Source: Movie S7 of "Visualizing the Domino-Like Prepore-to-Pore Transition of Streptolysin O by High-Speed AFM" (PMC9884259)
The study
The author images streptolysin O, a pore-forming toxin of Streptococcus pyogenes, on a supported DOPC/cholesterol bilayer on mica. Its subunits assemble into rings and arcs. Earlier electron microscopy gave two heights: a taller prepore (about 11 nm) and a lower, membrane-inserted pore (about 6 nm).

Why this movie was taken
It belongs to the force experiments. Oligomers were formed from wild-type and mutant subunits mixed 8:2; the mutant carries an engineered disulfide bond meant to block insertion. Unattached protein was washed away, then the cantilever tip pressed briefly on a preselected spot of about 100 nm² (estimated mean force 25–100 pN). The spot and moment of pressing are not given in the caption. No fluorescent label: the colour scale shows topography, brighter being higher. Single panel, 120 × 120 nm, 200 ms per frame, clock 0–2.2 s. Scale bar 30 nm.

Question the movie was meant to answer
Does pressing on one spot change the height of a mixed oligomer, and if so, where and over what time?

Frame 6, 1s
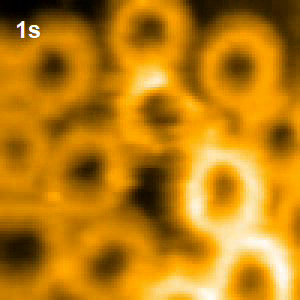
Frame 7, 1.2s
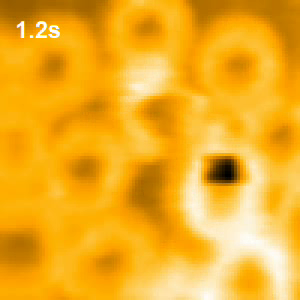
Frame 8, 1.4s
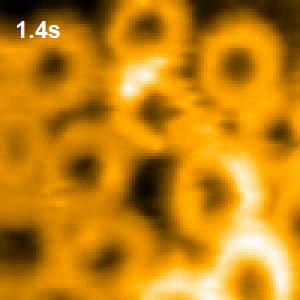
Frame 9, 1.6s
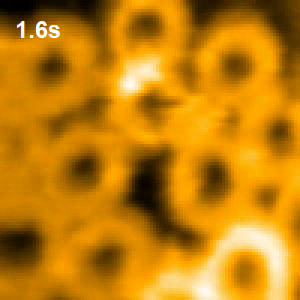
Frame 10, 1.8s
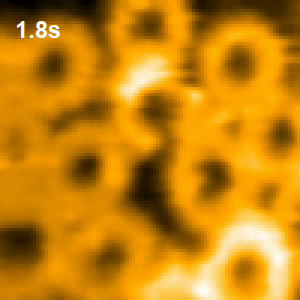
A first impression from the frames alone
Collapse runs in two stages and spares an arc that begins right beside the pressed spot. Seen: at 1.4 s about two-thirds of the wall is low, including the far wall, while one arc starting next to the pressed patch stays at full height. By 1.6 s that arc is low too. On the same scan lines at 1.4 s one wall is low and the opposite wall is tall, so this is not a frame cut in two by the scan. Inference: the collapse travelled from subunit to subunit mainly one way round, or paused at a barrier, because distance from the tip did not set the order. The barrier could be a cluster of locked subunits, bracing by the touching ring, or a seam in the ring. The notes say unmixed toxin can pause in a similar way, so a lock is not required.

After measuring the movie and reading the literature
Pressed toxin ring sinks unevenly within two images
In one toxin ring pressed by an AFM tip, most of the wall was low in the next image while an arc from the edge of the pressed spot to a neighbouring ring stayed tall for one more image; in the only other pressed ring filmed, no arc was left.

A streptolysin O ring drops from a tall prepore to a low inserted pore. Does a push on one spot make it drop in an order?

What cannot be tested comes first. Order of travel needs images between frames 7 and 8, and repeats. There are none between, and two pressed rings in all. The other (S6) left no tall arc: all angles were at 165 or below in its first usable frame, against 193-242 before.

The observation holds for this one ring. In frame 7 a box of about 120-210 nm2 marks the push on the 12 o'clock wall. In frame 8 the left wall is at the level of inserted neighbours while the right wall is fully tall on the same lines, 157 against 235 at row 62; both were 230-233 before. Opposite walls on one line are imaged nearly together, so this is no scan cut. The tall arc is about 27-34 nm of an 83 nm contour. Its upper end is at the edge of the pressed box; its lower end merges with the touching tall ring. In frame 9 all angles are low.

The interpretation holds in part. A mainly one-way run from the patch is the simplest reading, because the last subunits reached would then lie beside the patch. But one measurement speaks against a start there: in frame 8 the pressed wall stands at 0.36-0.46 of full height, while the left and bottom are at 0-0.25. A start near 9 o'clock, spreading both ways, would leave an arc centred near 3 o'clock, as seen. Blur beside bright objects can raise a low wall that much, so neither start is settled.

'Two stages' is not shown. About 50 nm fell in the first interval and about 30 nm in the next, which a steady front of 250-300 nm/s would give. That is fast for the paper's resolved fronts (peak 50-100 nm/s), so an uneven run is equally allowed.

Lingering tall arcs are ordinary: 3 of 5 other movies show one without pressing (S1, S2, S4). In S1 an arc beside a neighbour hardly changed over three frames, and Fig. 2c plots such a stall. These are wild-type or DTT-treated, so locked subunits are not required. Bracing by the neighbour is possible and untested.

The source paper already calls S7 force-triggered propagation and reports one-way runs in unpressed rings. It plots only collapse probability for pressed rings. What is left is where one arc lay, in 1 of 2 pressed rings: a lead for faster imaging, not a finding.

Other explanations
1. Start elsewhere on the left wall (about 9 o'clock), spreading both ways and reaching the patch late. About 25%. For: the tall arc is centred near 3 o'clock, opposite; the patch is intermediate in height. Against: it does not explain why collapse followed the press, unless the push acted at a distance. 

2. Real pause or slow stretch in the last arc, from the touching ring or the membrane (compatible with either start). About 20%. For: in unpressed S1 an arc beside a neighbour hardly changed over frames 3-5 (0.4-0.8 s), and Fig. 2c plots this kind of stall. Against: a steady front fits S7; only one intermediate image.

3. Pause at a cluster of locked subunits. About 5%. For: 8:2 mixture. Against: arcs linger in wild-type S1 and S2 and DTT-treated S4; no marker of subunit identity.

4. Scan cut, display scaling or unrelated fragment. About 2%. Against: same-line contrast; frames 8 and 9 have the display range of frames 1-6; the arc follows the former wall within 2-3 px.

About 3% left for other causes.

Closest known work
Nearest: PMC9884259 (source, opened). Same movie, same statement that collapse propagates along a pressed ring. Left over: only where the last arc lay relative to the press, in one ring.

PMC4714976 (Czajkowsky 2015; opening, start of Results and keyword passages read): compression converts locked perfringolysin O prepores; force computed over complete 36-mers. No front along a ring in the passages read.

PMC4381977 (Leung 2014; keyword passages read): suilysin mixed with locked subunits is largely trapped at 1:1, with more pores at 4:1; argues for a concerted change. No partly collapsed ring followed in time in the passages read.

Not opened, search abstracts only: PMC4841516, PMC9095878, PMC9457685.

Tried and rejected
Frame 7 brightness as a real height change: rejected, linear rescaling restores the scene. First radial profile followed the wrong ring in frames 9-12: discarded; replaced by a fixed ellipse and same-row values and by three trial centres with radius capped. In a check the 120-170 degree values in frames 9-12 are the neighbour ring and are not used. Slow-scan direction: S1 band shifts hint at bottom-up, others uninformative; so whether the rows below the box were imaged before or after the press is open, and frame 7 cannot show that the far wall outlived the press. Calibrated nm heights not attempted. In S2 the bright wall saturates, so only its presence is used.

